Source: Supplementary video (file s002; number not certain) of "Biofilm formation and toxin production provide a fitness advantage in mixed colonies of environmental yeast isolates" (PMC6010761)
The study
The authors grow environmental isolates of the yeast Saccharomyces cerevisiae as pure or mixed colonies on agar. Some strains form biofilm colonies (complex morphology, induced by low dextrose) and others form smooth colonies. One strain secretes the K2 killer toxin, which is active only at acidic pH. The authors compare how the strains fare alone and together.

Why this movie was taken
The paper cites its videos with the experiments on biofilm strains and the K2 toxin strain. The file has no descriptive caption, so it is unsure whether this colony is pure or mixed, which biofilm strain (YJM311 or YJM224) is used, and whether toxin is active. The left panel appears to be a light image and the right panel red fluorescence of the same colony. Strains were marked with mCherry or GFP, so red is presumably an mCherry-marked biofilm strain; the toxin strain could not be marked. Colonies in toxin assays grew at room temperature for about 6–7 days. No clock or scale bar is visible; frame interval and scale are unknown.

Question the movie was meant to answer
How does the colony's shape and extent change as it grows, and where in it are the red-marked cells?

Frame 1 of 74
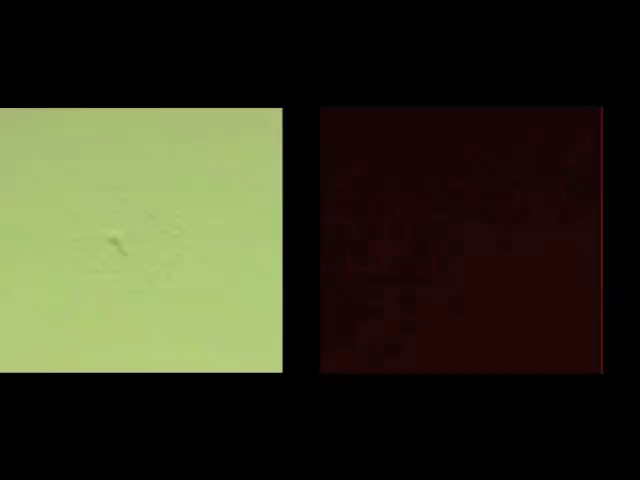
The yeast are at the very start of colony life: a sparse founding population on agar, probably a spotted inoculum, with too few cells to form an opaque mound. Only faint specks mark a roughly round patch of otherwise bare surface; the short dark groove within it could be a dent from inoculation, though a clump of cells is possible.

From here, each cell should bud, and daughters, unable to swim, will pile up and push outward, feeding on sugar that diffuses through the agar. In biofilm strains, low dextrose is known to favour expression of adhesins such as Flo11, which hold cells together so that a crowded colony spreads and buckles into folds; smooth strains form plain domes. If the K2 strain is present and the medium is acidic, its secreted toxin could bind the walls of sensitive neighbours and damage their membranes, but this file does not say whether the colony is mixed.

The mCherry panel, presumably reporting the biofilm strain, shows no signal above background. That fits a thin cell layer with too little reporter to detect, and does not show that marked cells are absent. The test is where mCherry appears as the colony thickens and expands.

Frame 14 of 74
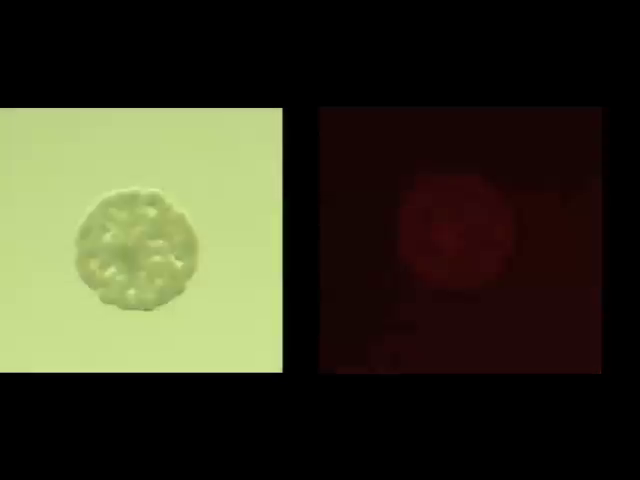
The founding yeast have multiplied in place, each cell or small cluster building a microcolony until neighbours met and fused into one continuous, opaque mound. The specks first became dense bumps across the patch, which then merged into fewer, broader lumps by the current frame. The footprint widened only slightly, so most new cells filled gaps and piled upward, probably because sugar was still plentiful under the whole patch. The lumpy surface and scalloped rim are probably leftovers of this merging, so they are not yet evidence of biofilm folding.

mCherry is now detectable across the whole disc, having first appeared faintly near the central mark. That mark also broadened as growth proceeded, which favours a cell clump over a bare dent, though cells filling a dent remain possible. Marked cells therefore seem widespread, with no clear excluded sector. Unmarked toxin-strain cells could still be interspersed, and shifting background brightness prevents reading the signal as cell number.

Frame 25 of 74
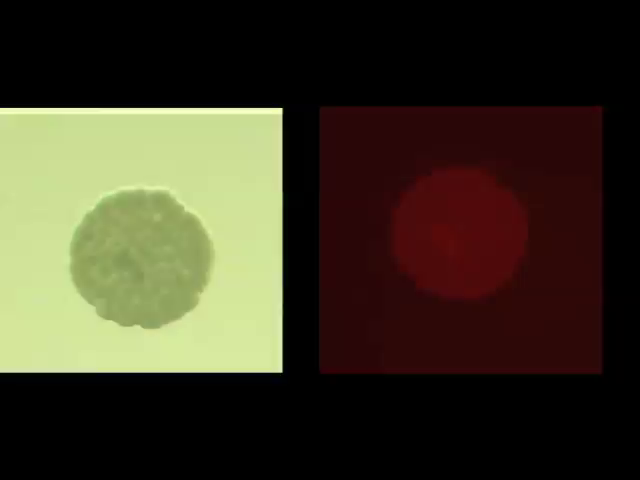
The colony has moved from mainly filling its interior to also advancing outward. It is about one-sixth wider than at frame 14, while the pale hollows between the old microcolonies have closed and the surface has become finely grained. Continued budding probably closes these thin spots, while cells at the rim, with unused agar ahead of them, push the edge outward. Because the lumps smoothed away, they were probably remnants of merging, as suspected, and biofilm folds have yet to form. The rim keeps its scallops, including the notched upper-right edge, as expected if non-motile daughters stay beside their mothers.

mCherry fills the enlarged disc to its edge, so marked cells, or their descendants, take part in the expansion. A slightly stronger patch coincides with the dark central mark, favouring locally thicker cells there. Background rose too, so brightness cannot measure reporter gain. No marked-cell sector is lost, giving no visible sign of killing, though unmarked cells could be intermixed. Images are held then jump, so growth rate is unreadable.

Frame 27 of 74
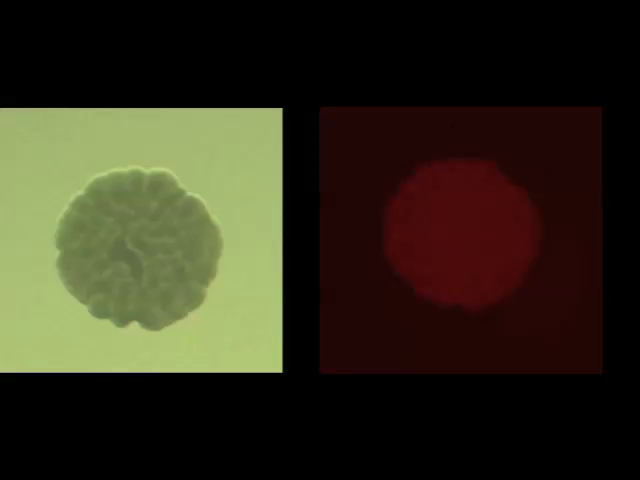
The colony has begun to wrinkle, the first good evidence here of biofilm morphology. A maze of ridges and furrows now crosses the interior, largely following the faint grain already present, and the rim has swollen into lobes separated by radial clefts, while the colony is about one-eighth wider. Probably cells keep budding inside a sheet held together by adhesins such as Flo11 and gripping the agar, so growth outpaces what the edge can relieve and the sheet buckles, starting from existing unevenness. Falling sugar may have strengthened adhesion, but neither adhesin nor dextrose is visible. Dimmer lighting may sharpen the relief, but would not make the deeper lobes.

The central mark remains the most light-blocking part of the colony, now bordered by ridges. Its mCherry lead has shrunk to about 3% above its surroundings as the rest of the disc caught up. That still favours a thicker cell layer there over an empty hollow, though the margin is small.

mCherry still fills the disc to its lobed edge, so marked cells spread throughout the folding colony. No marked sector is lost, though intermixed unmarked cells remain possible.

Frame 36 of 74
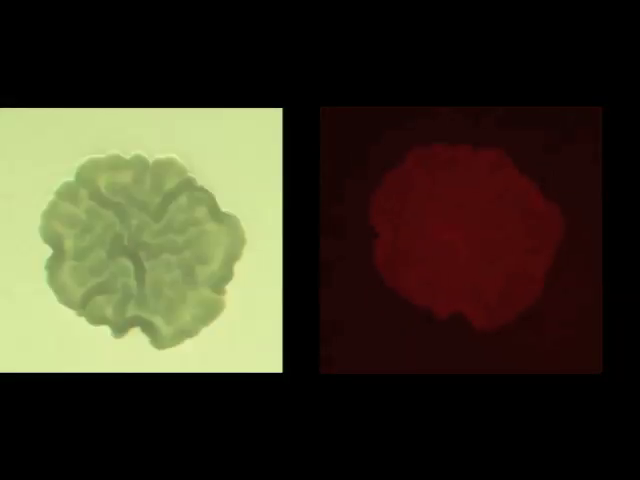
The biofilm colony is spreading fast, nearly a quarter wider than at frame 27, and it carries its wrinkle pattern outward as it grows. The creases keep their layout while the whole sheet stretches, the outer zone more than the centre, so cells are probably still budding throughout the colony and not only at its edge. Out of the shared maze a few creases deepen into dominant folds that branch from the centre toward the rim, while the finer wrinkles between them remain. Probably continued compression feeds the creases that already bend most easily; in other FLO11 yeast colonies, fine wrinkles likewise come first and thicker spokes follow (PMC4263361). Brighter lighting exaggerates the contrast.

The central mark has stretched into a dark band joined to this network, with mCherry again about a tenth stronger than around it, so it is probably a thick ridge of marked cells.

The rim advances unevenly: its right and lower-right lobes push out most, while the lower and left notches lag and deepen. Slower local budding, uneven founding or stronger adhesion could cause this; local killing by toxin is possible but unsupported.

mCherry follows the lobes and notches and still fills the colony, so marked cells remain along the advancing front with no visible loss of a sector.

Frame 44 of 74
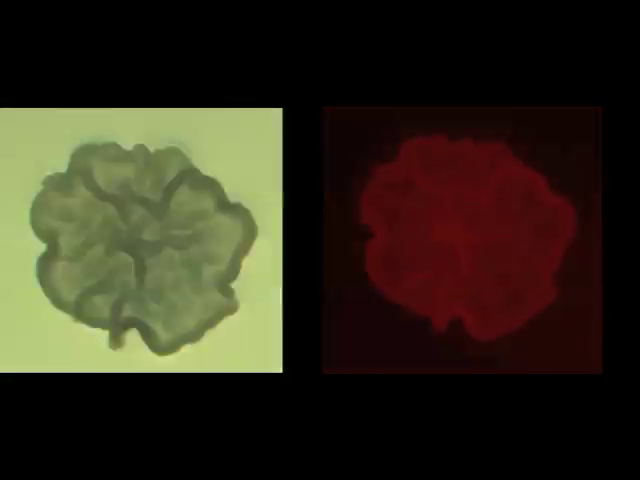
The biofilm colony is still expanding, now about 12% wider, and it is sharpening its main folds at the expense of the fine ones. The same large branches persist while, near the centre, the minor wrinkles between them fade and the number of distinct ridges falls by roughly a third. This is the first clear coarsening, probably because budding in a cohesive sheet adds material to existing folds, which bend more easily than new ones form. The folds converge on a star-shaped hub; dimmer lighting at the end deepens the contrast, but the convergence had begun before it.

Cells are also piling up at the margin, where the patchy thick stretches of rim have joined into an almost continuous light-blocking band with slightly raised mCherry. mCherry stays strongest at the hub and along the fold below it, which continues the old central mark, so marked cells are probably stacked thickly there, although focus or surface tilt could contribute.

At the lower margin, a small bump beside the deep notch has lengthened into a narrow finger carrying mCherry, so marked cells bud outward there while the notch lags. Marked cells still reach the whole rim, with no visible sign of toxin killing.

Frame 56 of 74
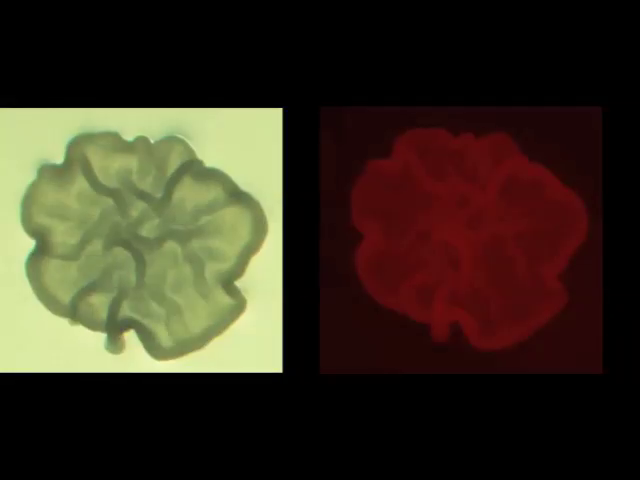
The biofilm colony is now sorting its cells into thick folds and thinner panels while spreading about another tenth. The main folds have kept their places, and between them finer radial folds have sharpened in the right and lower-right sectors, probably because continued budding in a cohesive sheet needs more creases as the sectors widen.

mCherry now traces the rim and much of this fold network, with dimmer panels between. The same folds are dark in the light image, so they are probably ridges of stacked marked cells; sharper focus or surface tilt could add to the contrast. The central hub has opened into several folds around small mCherry-poor patches, so it was probably a convergence of ridges rather than one solid mound.

Along the upper-right rim, shallow scallops have filled into a smoother arc, whereas the deep clefts persist. The lower finger has thickened but barely lengthened. Marked cells still occupy the whole front, and the dim patches follow the folding rather than forming a lost sector, giving no sign of toxin killing.

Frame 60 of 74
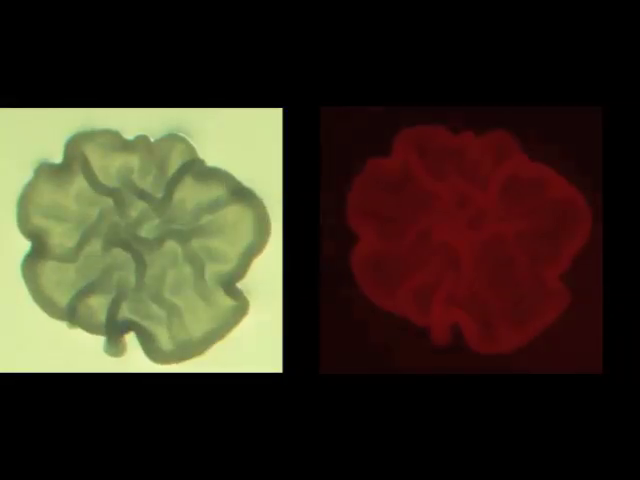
The colony's rim is now outpacing its interior, where growth has slowed but not stopped. The rim advances all round and most at the left, right and lower-right lobes, making the colony about 3% wider, while the region around the hub stretches by about 1.5% and carries its fold junctions slightly outward. Cells at the edge probably still reach fresh sugar, whereas those inside have depleted the agar beneath them or are held by adhesion to it and to each other. The folds keep their layout through this, as expected if they formed when the interior was crowding and are now mainly being carried along.

The lower finger and the deep notch beside it advance a little less than the neighbouring lobes, perhaps because cells there compete for the same sugar.

mCherry separates folds and rim from dimmer panels, including the small dim patch near the hub, which supports thick ridges of marked cells. The slight gain in this contrast arises while the outline stays still, so it is probably image quality and not newly stacked cells. Marked cells still reach the whole edge, with no visible sign of toxin killing.

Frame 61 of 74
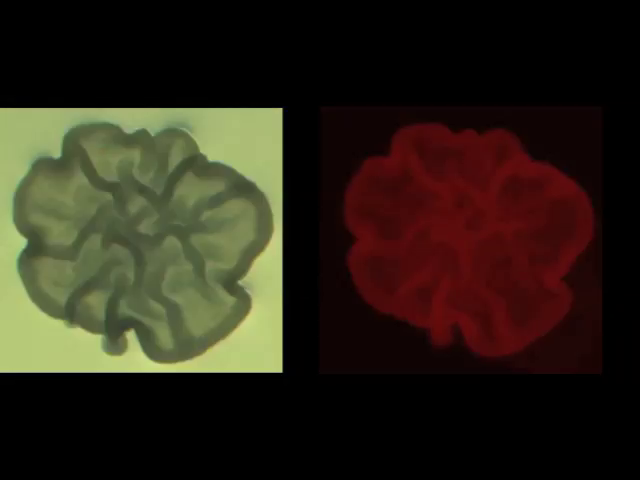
The biofilm colony is still adding cells to its folds while its rim creeps outward, least at the upper lobes and most at the lower-right, left and right ones, making it about 2–3% wider. The main folds keep their layout, but several look broader and more continuous. In the lower-right sector, faint creases have become distinct ridges running toward the rim, the upper-right fold now appears to join it, and a radial crease in the left sector is a little stronger. Dimmer lighting exaggerates this, but mCherry also shows the lower-right fold more clearly, between darker panels, so marked cells are probably piling up there. Budding in a cohesive sheet could feed these ridges as the agar beneath resists sliding.

The region around the hub stretches only about 1%, half as much as the rim, so the interior is slowing in spread while its folds are probably still thickening.

The lower finger and its notch advance slightly less than the lobes beside them. Marked cells still line the whole edge, with no visible sign of toxin killing, although unmarked cells could be intermixed.

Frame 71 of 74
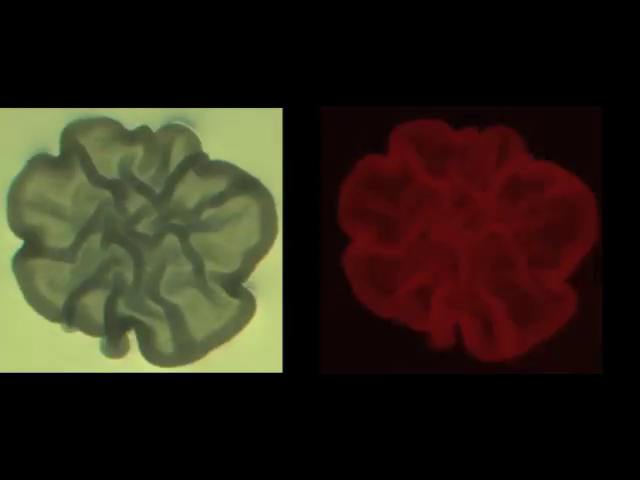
The colony is in slow, late-stage expansion: cells at the rim still add new ground while the area around the hub has nearly stopped spreading. The colony is about 4% wider, and its upper and lower lobes advance as well as the left and right ones. Around the hub the sheet stretches by less than 1% over the whole interval, so the radial folds lengthen mainly at their outer ends. Probably rim cells still bud on sugar from fresh agar, while depletion or adhesion restrains those behind them.

The main folds show little clear broadening, but the sheet is still creasing within its widening panels: a radial crease in the left sector strengthens and begins to show in mCherry. In other FLO11 colonies new spokes likewise arise between old ones as the rim lengthens (PMC4263361).

The finger and its notch again advance slightly less than the neighbouring lobes.

mCherry marks the folds and rim against dimmer panels, but this contrast blurred and then sharpened while the folds stayed put, so it is partly optical and a poor gauge of newly stacked cells. Marked cells still reach the whole front, with no sector lost, so toxin killing remains unsupported.

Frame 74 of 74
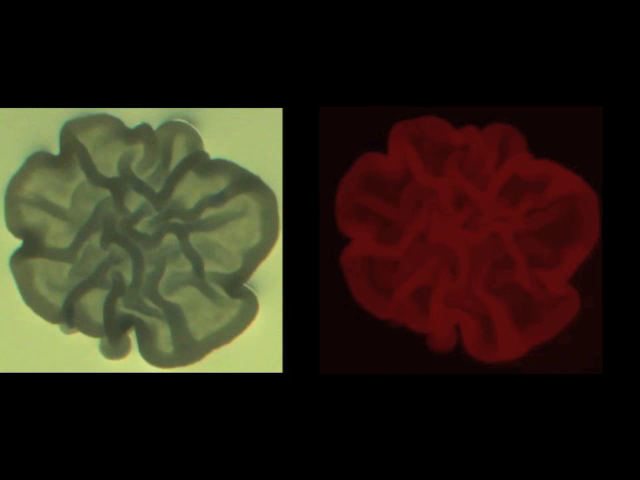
The colony ends still creeping outward, about 1–2% wider, with an interior that has almost stopped spreading. The rim advances slightly nearly all round, while the fold junctions around the hub and the deep clefts keep their places. Rim cells probably still bud on sugar from fresh agar, whereas interior cells are limited by depletion or held by adhesion; the movie cannot separate these.

mCherry now resolves the folds sharply, but the light image gains fine detail at the same moment while the folds stay put, so this is a better-quality final image and not a burst of growth. The sharper view does strengthen the earlier reading of location: most major folds in the light image, including the radial crease in the left sector, have an mCherry counterpart. Marked cells therefore probably form the thick ridges and rim, with thinner layers in the dimmer panels.

When the two images are matched by their folds, the mCherry outline coincides with the colony edge all the way round, so no unmarked margin is visible. In a companion movie from the same paper mCherry stops well short of the edge, so an unmarked rim would have been seen. Finely intermixed unmarked cells cannot be excluded, and nothing here shows toxin killing.

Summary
Yeast that cannot swim build this colony by budding in place, and their cohesion turns crowding into folds. At frame 1 a sparse founding patch lies on agar. By frame 14 its microcolonies have fused into an opaque mound carrying detectable mCherry, and by frame 25 the surface is finely grained and the rim is advancing. At frame 27 that grain has become a maze of wrinkles, probably because budding compresses a sheet bound by adhesins such as Flo11 (not imaged here). Up to frame 36 the whole sheet stretches and carries the same creases outward while a few deepen; by frame 44 the fine wrinkles near the centre fade, leaving branching folds that meet at a hub, and a thick rim band forms. The interior then slows before the rim does: from frame 56 to 60 it stretches half as much as the colony, and after frame 61 the hub region nearly stops while rim cells creep outward, probably on fresh sugar, and late creases appear in the widening panels. The colony ends about 2.4 times as wide as the founding patch. The file holds only about twenty distinct images, so with the interval unknown these stages cannot be converted to hours or rates.

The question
The movie answers this partly. Shape and extent are clear: a round patch (frame 1) becomes a wrinkled disc (frame 27), then a larger, deeply lobed colony with radial folds (frames 44, 61 and 74). Marked cells are first seen at the central mark, fill the disc by frame 14, reach the whole rim throughout, and later follow folds and rim with dimmer panels between (frames 56–74). Focus, image quality and thickness affect this pattern, so brightness does not measure cell density. Matched by its folds, the mCherry outline coincides with the colony edge. The paper's two companion movies differ: in one, mCherry covers only about four-fifths of a colony with an unmarked margin; in the other, a smooth colony ends with only scraps of mCherry near its edge. By comparison this colony is probably the marked biofilm strain alone, or nearly so, but intermixed unmarked cells and toxin activity cannot be tested here.

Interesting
1. Wrinkles are inherited, selected, then locked (frames 25–61). The maze follows earlier grain and a subset of creases takes over, rather than a new pattern forming. Hierarchical wrinkling of a sheet on softer agar is one explanation, proposed for FLO11 colonies (PMC4263361). The sequence is clear, the mechanism a guess. Test: image FLO11-deleted and wild-type colonies on different agar stiffnesses and dextrose levels, tracking surface height.

2. Neighbouring lobes outgrow a lower notch with a finger beside it, which persist from about frame 44. Uneven founding, sugar competition (which makes petals in a model of such colonies, PMC4263361) or local adhesion could lock in early differences. Persistence is clear; the cause is not. Test: replicate colonies, pattern gaps in the inoculum, and track lineages with two colours.

3. Panels between folds are dim in mCherry (frames 56–74). They are probably thinner, since they also transmit more light, but reporter loss, dead cells or unmarked cells could contribute. Confidence is moderate. Test: section the colony or use confocal depth imaging with a viability dye, and plate cells from folds and panels to count marked and unmarked colonies.

